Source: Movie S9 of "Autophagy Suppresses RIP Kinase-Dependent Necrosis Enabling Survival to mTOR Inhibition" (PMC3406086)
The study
The authors treat human renal cell carcinoma lines with the mTOR inhibitor CCI-779 (temsirolimus), with chloroquine (CQ), which blocks lysosomal breakdown of autophagy cargo, or with both, and test how the cells respond. RCC4 and A498 lines, which are VHL-mutant, are compared with and without re-expressed VHL.

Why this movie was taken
It is the no-drug condition for A498 cells re-expressing VHL, under normal growth conditions; companion movies show the same cells with CQ, CCI-779 or both. A single greyscale transmitted-light field (it looks like phase contrast; the paper does not say) on an Olympus IX71 inverted microscope in an environmental chamber. No fluorescent marker is described. Images were taken every 10 min for 30 h (182 frames). No scale bar is given. The text printed at the top appears to be stage coordinates, not a clock.

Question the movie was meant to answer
How do A498 cells with VHL look and behave over the recording without drug, as a baseline for the treated movies?

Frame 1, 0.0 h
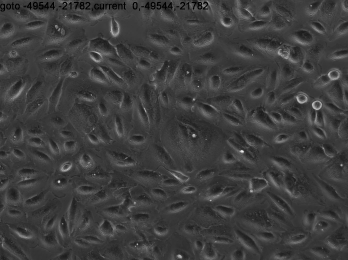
These A498 kidney carcinoma cells carry re-expressed VHL, the ubiquitin-ligase subunit that marks HIF-α for destruction in normal oxygen, so the pseudo-hypoxic programme of the parental line should be damped. In fed cells generally, mTORC1 drives protein synthesis and growth while restraining autophagy, leaving a basal flux in which lysosomes digest worn-out components. The companion movies disturb that balance, with CCI-779 inhibiting mTORC1 and CQ blocking the lysosomal step. Here neither drug is present, so the cells set the baseline for shape, movement, division and death.

At the start the cells form a crowded, nearly confluent sheet and look mostly healthy. Most are well-spread ovals or spindles, with a thicker cell body surrounded by thin lamella that meets or overlaps its neighbours, and some raise bright, ruffled or retracting edges. Sizes vary widely: one giant, very flat cell near the centre dwarfs those around it and is probably polyploid or senescent, as is common in carcinoma lines. A few cells have rounded up with bright rims, which could mean mitosis or detachment before death; one lumpy, granular cell is more likely dying. Following their fate will decide. Without a marker, autophagy itself cannot be read here, and few cells show obvious large vacuoles.

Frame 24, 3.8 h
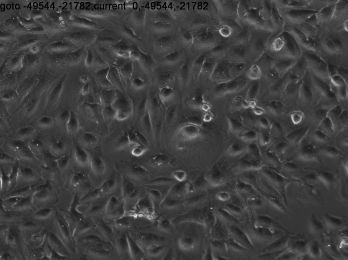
Fed, drug-free cells are cycling, and most of the rounding I left open at the start is mitotic. Toward the right edge, one cell is a bright sphere at 2.0 h, a pair of small ruffled daughters by 2.5 h, and is already respreading by 3.1 h. Another nearby goes from sphere to pair between 3.1 and 3.8 h. The original spheres there likewise become blebby or flat within about 1.3 h, fitting late division rather than death. In animal cells generally, Cdk1 activity loosens adhesions while cortical actomyosin rounds the cell; blebbing at mitotic exit gives way to renewed adhesion and spreading.

The lumpy, granular cell follows another course: it stays refractile and never splits or respreads, so it is probably a dying cell or corpse lying on a large neighbour. The giant cell does not divide, though its central body looks thicker by 3.8 h. Neighbours keep shifting and elongating, and gaps open despite these divisions, so the sheet remains motile.

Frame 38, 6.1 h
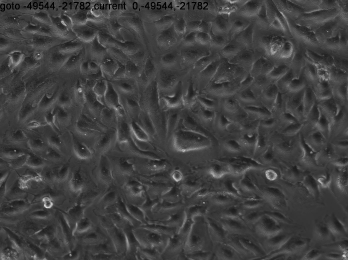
The drug-free sheet keeps dividing, with several cells completing mitosis in different places and at different times, as expected of an unsynchronised population. Just right of the giant cell, one cell is a sphere at 4.6 h, a pair at 5.0 h and low, spreading daughters by 5.3 h. Toward the left edge, another goes from sphere to pair between 5.8 and 6.1 h. Such quick exits suggest that spindle assembly and cytokinesis usually proceed without long delay.

One small cell just below the giant is different: a raised wedge at 3.8 h, it draws in to a sphere by about 5 h and is still unsplit at 6.1 h. It could be held in mitosis, poorly attached or dying. The giant cell still does not divide. Its body broadens into a wedge while its flat lamella shrinks and neighbours close in, probably through actomyosin-driven reshaping and crowding. The lumpy cell tightens into a smooth oval body within the outline of its large neighbour until about 5.3 h, then turns granular again by 5.8 h; engulfment followed by breakdown is possible, but so is a corpse lying on top.

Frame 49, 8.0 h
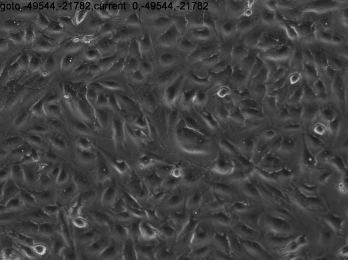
Mitosis continues at a brisk pace, and one cell left of the giant shows nearly the whole shape cycle. It is a flat oval at 6.8 h, a sphere at 7.0 h, a dumbbell at 7.3 h as the cleavage furrow constricts, a blebbing pair at 7.6 h and two low daughters by 8.0 h. Its rounding exposes bare substrate that daughters and neighbours largely cover again, probably by Rac- and actin-driven spreading. The larger gap toward the lower right edge also fills.

Several adjacent cells up and left of the giant round together at 6.5 h and bleb by 6.8 h; they may be related cells with similar cycle timing.

The small cell below the giant has now been a sphere for about three hours without splitting, several times longer than the dividing cell nearby, which makes ordinary mitosis unlikely. The giant remains undivided. The lumpy cell is no longer distinct, so its death remains unconfirmed: clearance, detachment or flattening could explain its loss.

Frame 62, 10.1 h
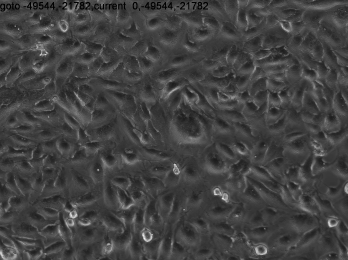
The small rounded cell below the giant now appears to be dying. It stays round until 9.0 h, turns spiky and blebby at 9.4 h, breaks into a beaded cluster by 9.8 h and shrinks to a compact refractile remnant by 10.1 h, without making spreading daughters. Abrupt blebbing and shrinkage fit apoptosis, in which caspase-activated ROCK typically drives cortical contraction. Its long rounding could reflect failed mitosis or lost adhesion, so occasional death belongs to the drug-free baseline.

Division still dominates. Below and to the right of the giant, one cell rounds by 8.6 h, is a pair at 9.0 h, blebs at 9.4 h and has largely flattened by 9.8 h; a nearby sphere becomes a pair between 9.8 and 10.1 h. Toward the bottom, another cell rounds more slowly, over about two hours, and has not divided.

Two cells against the giant also divide. One beside it is a pair at 9.0 h and flat by 9.6 h. The other, lying along its upper margin, rises at 9.0 h, is a blebbing double mass at 9.3 h and spreads by 9.6 h. The giant's body is then darker and rounder, with a ragged upper margin where this cell lay; it remains undivided.

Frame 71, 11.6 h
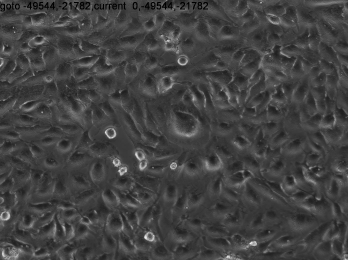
Neighbouring cells between the giant and the left edge enter mitosis in a short local wave, perhaps because they descend from the same recent divisions. Two round by 10.9 h; one becomes a blebbing double mass at 11.3 h and a pair by 11.6 h, while its neighbour stays single at 11.3 h and is a pair by 11.6 h. A third draws in its edges and is a sphere by 11.6 h. Their rounding pulls cytoplasm off the substrate and opens a bare strip between them.

Last interval's new pair below the giant blebs at 10.3 h and is flat by 10.6 h, confirming a rapid exit. Two round cells near the bottom are less regular: one stays round throughout, possibly delayed in mitosis, while the other becomes a broad blebbing patch by 10.6 h and still leaves refractile material at 11.6 h, so either division or death remains possible.

The small remnant below the giant stays compact and never respreads, supporting death. The giant's body becomes more compact, with a thicker-looking lower rim, but does not divide.

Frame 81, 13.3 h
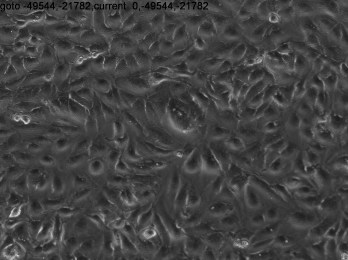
The local mitotic wave left of the giant finishes, and the daughters seal the strip it opened. Its last sphere is a blebbing pair at 11.9 h, low by 12.8 h and nearly flat by 13.3 h, so renewed adhesion and spreading take longer than cleavage itself. Divisions elsewhere keep the same pace: a cell between the giant and the right edge is a sphere at 12.1 h, a blebbing cluster at 12.4 h and flattened by 12.8 h, which shows how violent blebbing at mitotic exit can resemble death for a moment.

The isolated round cell near the bottom never splits, now over three hours. Its broader, uneven outline fits mitotic delay, slippage or early death. The refractile material nearby also persists, making death there more likely than division.

The giant's body broadens again and bright inclusions appear by 12.8 h, perhaps vesicles, lipid droplets or swallowed debris; without a marker, they cannot be called autophagic. Two neighbours below it become wedges pointing toward it, probably through directed spreading or tension.

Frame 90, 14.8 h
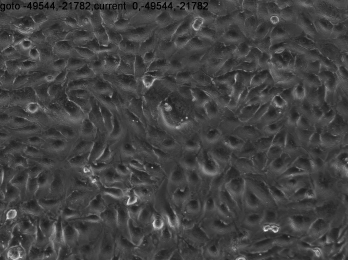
The drug-free sheet keeps dividing quickly, and one of the two wedges below the giant is now among the dividing cells. It pulls in its edges by 13.9 h, is a dumbbell at 14.3 h and leaves two low daughters by 14.6 h. Its earlier wedge shape may therefore partly have been a prelude to mitosis, rather than only directed spreading or tension. Left of it, an oval cell still broad at 13.9 h retracts by 14.3 h, becomes a pair by 14.6 h and blebs by 14.8 h.

The isolated round cell near the bottom, which had loosened and broadened, tightens again into a bright sphere by 13.6 h and still has not split more than four hours after it first rounded. Loosening and re-rounding without cleavage fit weak or contested adhesion at least as well as mitotic arrest, though death could follow. The apoptotic remnant below the giant vanishes by 13.6 h, probably washed off or engulfed by neighbours.

The giant's body shrinks and its inclusions grow more prominent, consistent with vacuolation or swallowed debris, possibly early stress; it remains undivided.

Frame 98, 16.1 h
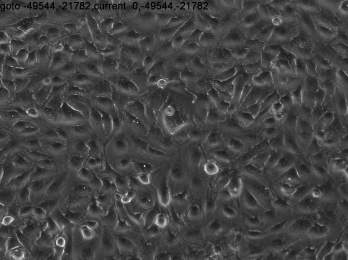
The drug-free sheet keeps up its quick, scattered divisions. Below and left of the giant, a spindle-shaped cell contracts to a bright oval by 14.9 h, is a blebbing double mass by 15.2 h and is nearly flat by 15.9 h. Near the right edge, another cell goes from oval at 15.4 h to blebbing pair at 15.6 h and low daughters by 15.9 h.

Rounding itself varies in speed. A raised wedge below and right of the giant, probably the one that had not divided, draws in over about an hour to become a sphere by 16.1 h. It leaves a thin tail, as if its adhesions release gradually, and has not split.

Not every bright cell resolves this way. The isolated cell near the bottom loosens at 14.9 h and draws in again by about 15.4 h without dividing, so its roundness comes and goes. The angular cell beside the first dividing cell stays refractile without respreading, and a cell above the giant tightens into a small sphere; delay or death is possible for both. In the giant, the scattered inclusions merge into one prominent round body from 14.9 h, perhaps a vacuole or engulfed corpse, while the dark cell body narrows around it.

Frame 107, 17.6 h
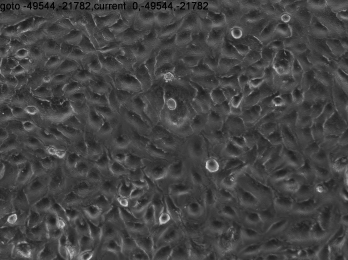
The drug-free sheet is still dividing quickly, but one cell now looks held up. Several cells below and left of the giant finish in turn: an angular bright cell is a blebbing cluster by 16.2 h and flat by 16.9 h, and a sphere further down blebs by 16.6 h. By contrast, the wedge that rounded below and right of the giant stays a smooth, intact sphere throughout. After at least 1.5 h, it may be held by the spindle checkpoint. Its neighbour rounds, blebs at 16.9 h and has largely flattened by 17.6 h, so local conditions alone do not explain the delay.

The small sphere above the giant turns spiky and granular by 16.2 h and never makes visible daughters, favouring death. The giant's narrowing now reverses: its lower body broadens while the inclusion becomes a sharper, larger oval. That argues against terminal collapse and fits a swelling vacuole or engulfed cell, probably tolerated so far.

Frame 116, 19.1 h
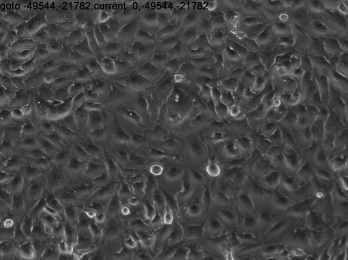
The giant cell abruptly loses its large round inclusion: the oval is still at full size at 17.9 h but gone by 18.1 h, one image later, leaving a few bright granules. The cell stays attached though its body narrows again, so this looks more like a vacuole emptying or collapsing, or an engulfed body escaping or breaking up, than death. A neighbour against the giant's right margin rises at 17.9 h, is round by 18.1 h and a blebbing pair by 18.6 h; its pull may have disturbed the giant, but the coincidence proves nothing. The remaining granules cannot be identified as lysosomes or autophagic vesicles.

Elsewhere, drug-free cells keep dividing. Below and left, one rounds from 17.9 h, is a clean pair by 18.6 h and has lower, still partly rounded daughters by 18.9 h. The smooth sphere up and right of the giant elongates at 18.9 h and is a blebbing cluster by 19.1 h, probably mitotic exit after a slow mitosis, though death is possible until the pieces respread.

The sphere below the giant remains intact after about 3 h, consistent with mitotic arrest. A flat cell to its left rounds by 18.6 h and now offers a useful comparison.

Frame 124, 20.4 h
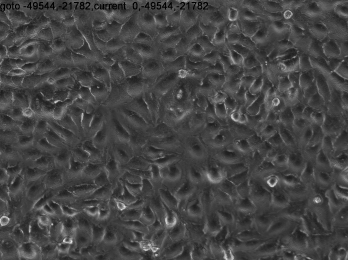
The cell held as a sphere below the giant finally relaxes, apparently without dividing. It stays smooth and round to 19.6 h. From 19.7 h its upper edge softens, and by 20.4 h it is a broader, lower single body with no visible furrow or second daughter. After more than 3 h of rounding, mitotic slippage is a good candidate: in other cells, cyclin B1 is slowly degraded during arrest until mitosis cannot be sustained and a tetraploid G1 cell results [PMC3006339]. That would be a plausible origin for giants like its neighbour. Failed cytokinesis, or rounding that was never mitotic, would look the same here because DNA is not visible.

The comparison cell to its left becomes a clean pair at 19.2 h and is spreading by 19.6 h, so division remains rapid nearby. Farther to the lower right, a cell is newly spherical by 20.1 h and not yet split. Near the bottom, a sphere becomes a clear pair at 20.1 h and a granular, blebbing cluster by 20.2 to 20.4 h, which fits mitotic exit. The giant stays attached and undivided, and its largest granules begin to swell.

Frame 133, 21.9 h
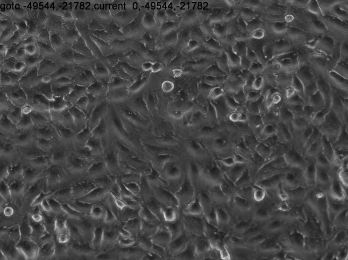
The cell that left its sphere below the giant sinks into the sheet by 21.2 h as one body without a visible second daughter, strengthening the case for exit without division. It readheres and survives through this interval, so hours of rounding need not end in death.

Nearby, mitosis runs normally: an oval cell present at 21.2 h is a pair by 21.5 h and has low, tapered daughters by 21.9 h. The blebbing pair near the bottom flattens by about 21 h.

Large flat cells left of the giant round by 20.9 h. One blebs at 21.2 h and is spreading by 21.5 h, whereas the one bordering the giant is still a smooth, large sphere after an hour, too early to call arrested. A third becomes a pair by 21.9 h.

The giant's bright granules do not simply persist: they swell into a two-lobed body that grows by roughly two thirds between 20.4 and 21.4 h, then largely disappears by 21.7 h. This repeats, on a smaller scale, the earlier growth and sudden loss of its large inclusion. A compartment that fills and empties explains a repeat more easily than one engulfed cell, though debris moving on the surface is possible and lysosomal clearance cannot be shown here.

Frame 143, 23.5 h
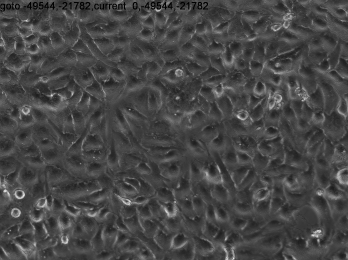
The drug-free sheet is still dividing, and the large sphere bordering the giant was not arrested. Between 22.0 and 22.2 h it erupts into a broad spray of blebs; by 22.7 h the material has gathered into two masses that lower and stretch out, and by 23.5 h flat cells cover the site, so mitotic exit fits better than death. A second sphere, below and right of the giant, blebs as violently at 22.4 h, then gathers into a low oval by 23.0 h; two daughters are not clear, leaving failed cytokinesis possible. Such blebs generally form when contractile cortex detaches from membrane before adhesion recovers.

Near the lower right edge, another cell is round at 23.0 h and blebbing by 23.5 h, exposing bare substrate. By contrast, the sphere near the lower left edge has been round and unsplit since about 11.4 h, roughly twelve hours, far beyond any normal mitosis here. Up and right of the giant, another refractile sphere, round since about 13.3 h, becomes granular from 23.4 h, favouring death.

Below the giant, the cell that had flattened without dividing is drawing up again from 22.7 h. Bright granules swell over the giant a third time, peaking at 22.9 h and shrinking by 23.5 h.

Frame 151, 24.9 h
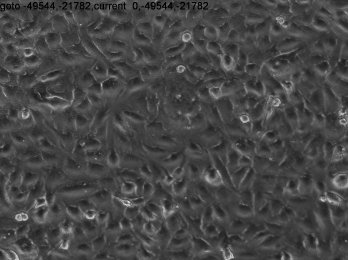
The drug-free sheet keeps dividing, but two neighbouring spheres near the lower left edge leave the rounded state very differently. The upper one, round for under an hour, blebs by 23.7 h, and low cells occupy its site by 24.2 h, fitting normal mitotic exit. The lower one, held round for about twelve hours, is smooth at 23.7 h, erupts into a granular spray at 23.9 h and draws together by 24.4 h, leaving two compact, refractile bodies at 24.9 h. Daughters slow to readhere remain possible, but after so long a delay death is at least as likely; respreading must decide.

Below the giant, another cell contracts by 24.2 h, blebs at 24.4 h and is lower by 24.7 h. The blebbing cell near the lower right edge flattens by about 24.0 h, and spreading cells cover the bare substrate by 24.9 h, so the sheet still repairs its gaps.

The cell below the giant that had flattened without dividing keeps drawing in, its rim bright by 24.2 h. The small sphere above the giant, refractile since about 16 h, and another to its right never split, suggesting poor attachment or death as much as delay. The giant stays flat, with some granules persisting over it.

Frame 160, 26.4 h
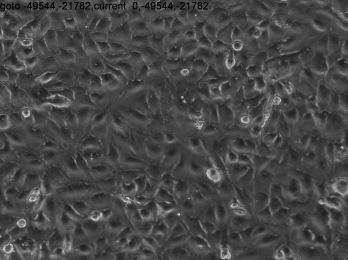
Mitosis remains fast in the drug-free sheet. Left of and below the giant, a raised oval at 25.5 h is a sphere by 25.9 h and low again by 26.2 h. To the giant's right, a cell rounding by 25.4 h is a clean pair by 25.9 h and spreading by 26.2 h, right beside a sphere that never splits. That contrast points to something inside the held cell, perhaps an unsatisfied checkpoint or lost adhesion, rather than shared surroundings. Farther down, another cell contracts from 25.9 h and is a pair by 26.4 h.

The two refractile bodies near the lower left edge do not respread; by 25.9 h only one round body is clear, which favours death after the twelve-hour hold.

Other long-held cells show that roundness can reverse. Near the bottom, the isolated cell that first rounded at about 10 h has sunk to a low wedge by 26.4 h without dividing. Below the giant, the cell that flattened some five hours earlier is again almost a sphere by 26.2 h. A second mitosis so soon would be surprising, so weak adhesion or crowding may explain its rounding.

At the giant's lower margin, a cell rounds by 26.2 h and is a granular cluster by 26.4 h, so exit and death both remain open. The giant stays flat.

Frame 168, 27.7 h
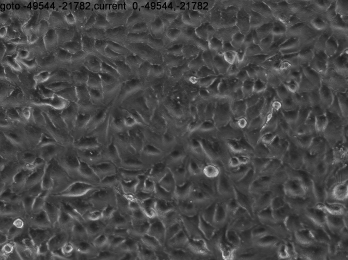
The drug-free sheet still divides quickly, and the granular cluster at the giant's lower margin resolves in favour of mitotic exit: it loses its blebs by 26.9 h and low, spread cells cover its site by 27.7 h. Left of the giant, a cell is a sphere at 26.9 h, blebs by 27.2 h and is nearly flat by 27.7 h. To the lower right, another rounds from 26.9 h and is a pair by 27.5 h.

The small body above the giant takes the other course. Refractile and unsplit for more than ten hours, and already spiky at 16.2 h, it turns spiky again at 26.9 h, then shrinks to a compact remnant without respreading. It is probably dead, though when it died is uncertain.

The held sphere to the giant's right still has not split. The large cell below the giant tightens into a smooth sphere; it is the same cell that rounded, then flattened around 20 to 21 h without dividing. Renewed mitotic arrest is possible, but repeated rounding without cleavage fits unstable adhesion as well.

Beside the other persistent sphere, an elongated cell narrows into a bright, beaded strand, probably retracting or dying. The giant stays flat and undivided, with a few granules.

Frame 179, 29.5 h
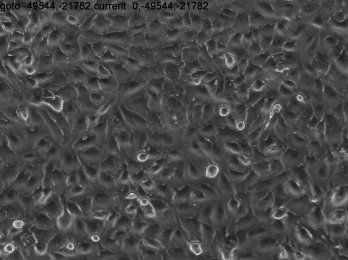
Near the end of the recording, drug-free cells still run mitosis quickly. Below and left of the giant, a large spindle cell pulls in its long tails by 28.0 h, is a sphere by 28.3 h, erupts into blebs by 28.8 h and has low cells at its site by 29.5 h. Above it, a cell that is round at 28.8 h becomes a beaded cluster by 29.2 h and is low by 29.5 h. Both fit mitotic exit followed by readhesion.

Prolonged rounding persists alongside this. The large cell below the giant, now in its second rounding, has stayed a smooth sphere for about three hours without splitting; mitotic arrest remains possible, but DNA is not visible and unstable adhesion would look the same. The sphere to the giant's right also stays whole, while a neighbour newly rounds beside it at 29.2 h. A cell left of the large sphere has been round for about an hour, too soon to judge. Farther right, a sphere yields two small bodies at 28.5 h, but only one compact refractile body is clear by 29.5 h, favouring death.

The giant remains attached and undivided. The baseline is thus a crowded, cycling sheet with occasional long-rounded cells and death.

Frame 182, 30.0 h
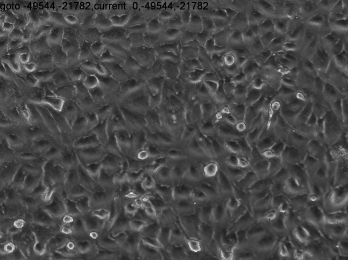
In its last half hour, the drug-free sheet still divides quickly. Near the lower left, a cell trailing a long process draws it in and rounds by 29.7 h, elongates by 29.8 h and is a clean pair by 30.0 h. Its daughters lie along the line of the former tail, fitting other work in which retraction fibres help orient the spindle [PMC7614879]. A sphere below the giant and an oval toward the lower right both erupt into blebs by 29.7 h and sink lower by 30.0 h, probably mitotic exit. Up and left of the giant, another cell newly rounds.

Of the two spheres right of the giant, the one that rounded only at about 29.2 h becomes two small refractile bodies by 30.0 h. That timing fits ordinary cleavage better than apoptotic fragmentation, though the movie ends before respreading can decide; its long-held neighbour stays whole. The large sphere below the giant does not divide, and the giant itself stays flat, attached and undivided. The baseline therefore already includes vigorous division, long rounding without division and some death, against which drug effects must be judged.

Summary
Fed A498 cells with re-expressed VHL form a crowded, motile sheet that keeps dividing. From work elsewhere, active mTORC1 should support their growth and restrain autophagy, but neither is reported here. Well-spread ovals and spindles predominate at 0.0 h; by 30.0 h the sheet is more tightly packed, with more compact, polygonal cells. A rough count of cell bodies rises by nearly half, mostly in the first 20 h, although crowding hides some later cells.

Division recurs throughout. Cells typically round, cleave, bleb and respread within about an hour or two, as at 6.8–8.0 h left of the giant cell. Neighbours and daughters cover bare substrate, including the strip opened by the mitotic wave at 10.9–13.3 h.

A minority stay round for hours, and they become commoner later. One fragmented at 9.4–10.1 h, probably by apoptosis. Another stayed round from about 11.4 to 23.7 h, then burst into blebs and did not respread. A third, below the giant, rounded from 16.1 to 19.6 h, flattened by 21.2 h without visible daughters, and rounded again by about 26 h, staying whole to the end. The giant lost a large inclusion between 17.9 and 18.1 h, then gained and lost smaller ones, and remained attached and undivided.

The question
The movie answers clearly for shape and behaviour: without drug, these cells remain mostly attached, motile and proliferative for 30 h. Compare 0.0 h with 30.0 h for survival and packing; 6.8–8.0, 10.9–13.3 and 25.4–26.2 h for division and respreading; and 9.4–10.1 and 23.7–25.9 h for occasional probable death. Widespread vacuolation or collapse is not seen. By the same rough count, cell bodies fall by about half in the companion movie with both drugs, so the baseline is distinguishable from that treatment.

As a quantitative baseline it answers only partly. Individual divisions and deaths were not fully counted, some fates are ambiguous, and this is one field. Autophagic flux, mTORC1 activity and VHL's contribution cannot be judged without markers or matched cells.

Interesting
First, cells rounded for hours meet different fates: apparent death (9.4–10.1 h; 23.9–25.9 h after about 12 h), or respreading without division, as in a cell near the bottom between about 10 and 26.4 h. The cell below the giant even flattens and rounds twice (16.1–30.0 h). In drug-arrested mitosis elsewhere, death and slippage compete independently [PMC3006339]. Slippage could create giants, but repeated rounding also fits unstable adhesion. Delay is clear; mechanism is not. Image H2B and a cyclin B reporter, and test whether inhibiting the checkpoint kinase Mps1 shortens rounding.

Second, the giant's inclusion vanishes within about 10 min at 17.9–18.1 h, yet the cell survives. A smaller one swells from 20.4 to 21.4 h and is largely gone by 21.7 h; another peaks at 22.9 h. Repetition favours a compartment that fills and empties over a single engulfed cell. The losses are clear, but identity is uncertain, and bodies lying on top are possible. Use membrane and LAMP1 labels with confocal stacks, plus mixed cells of two labels.

Third, neighbours divide close together in time, notably at 10.9–11.9 h, perhaps because sisters inherit similar cycle timing. Confidence is low, since chance clustering is possible. Track lineages with FUCCI and compare sisters with unrelated neighbours.

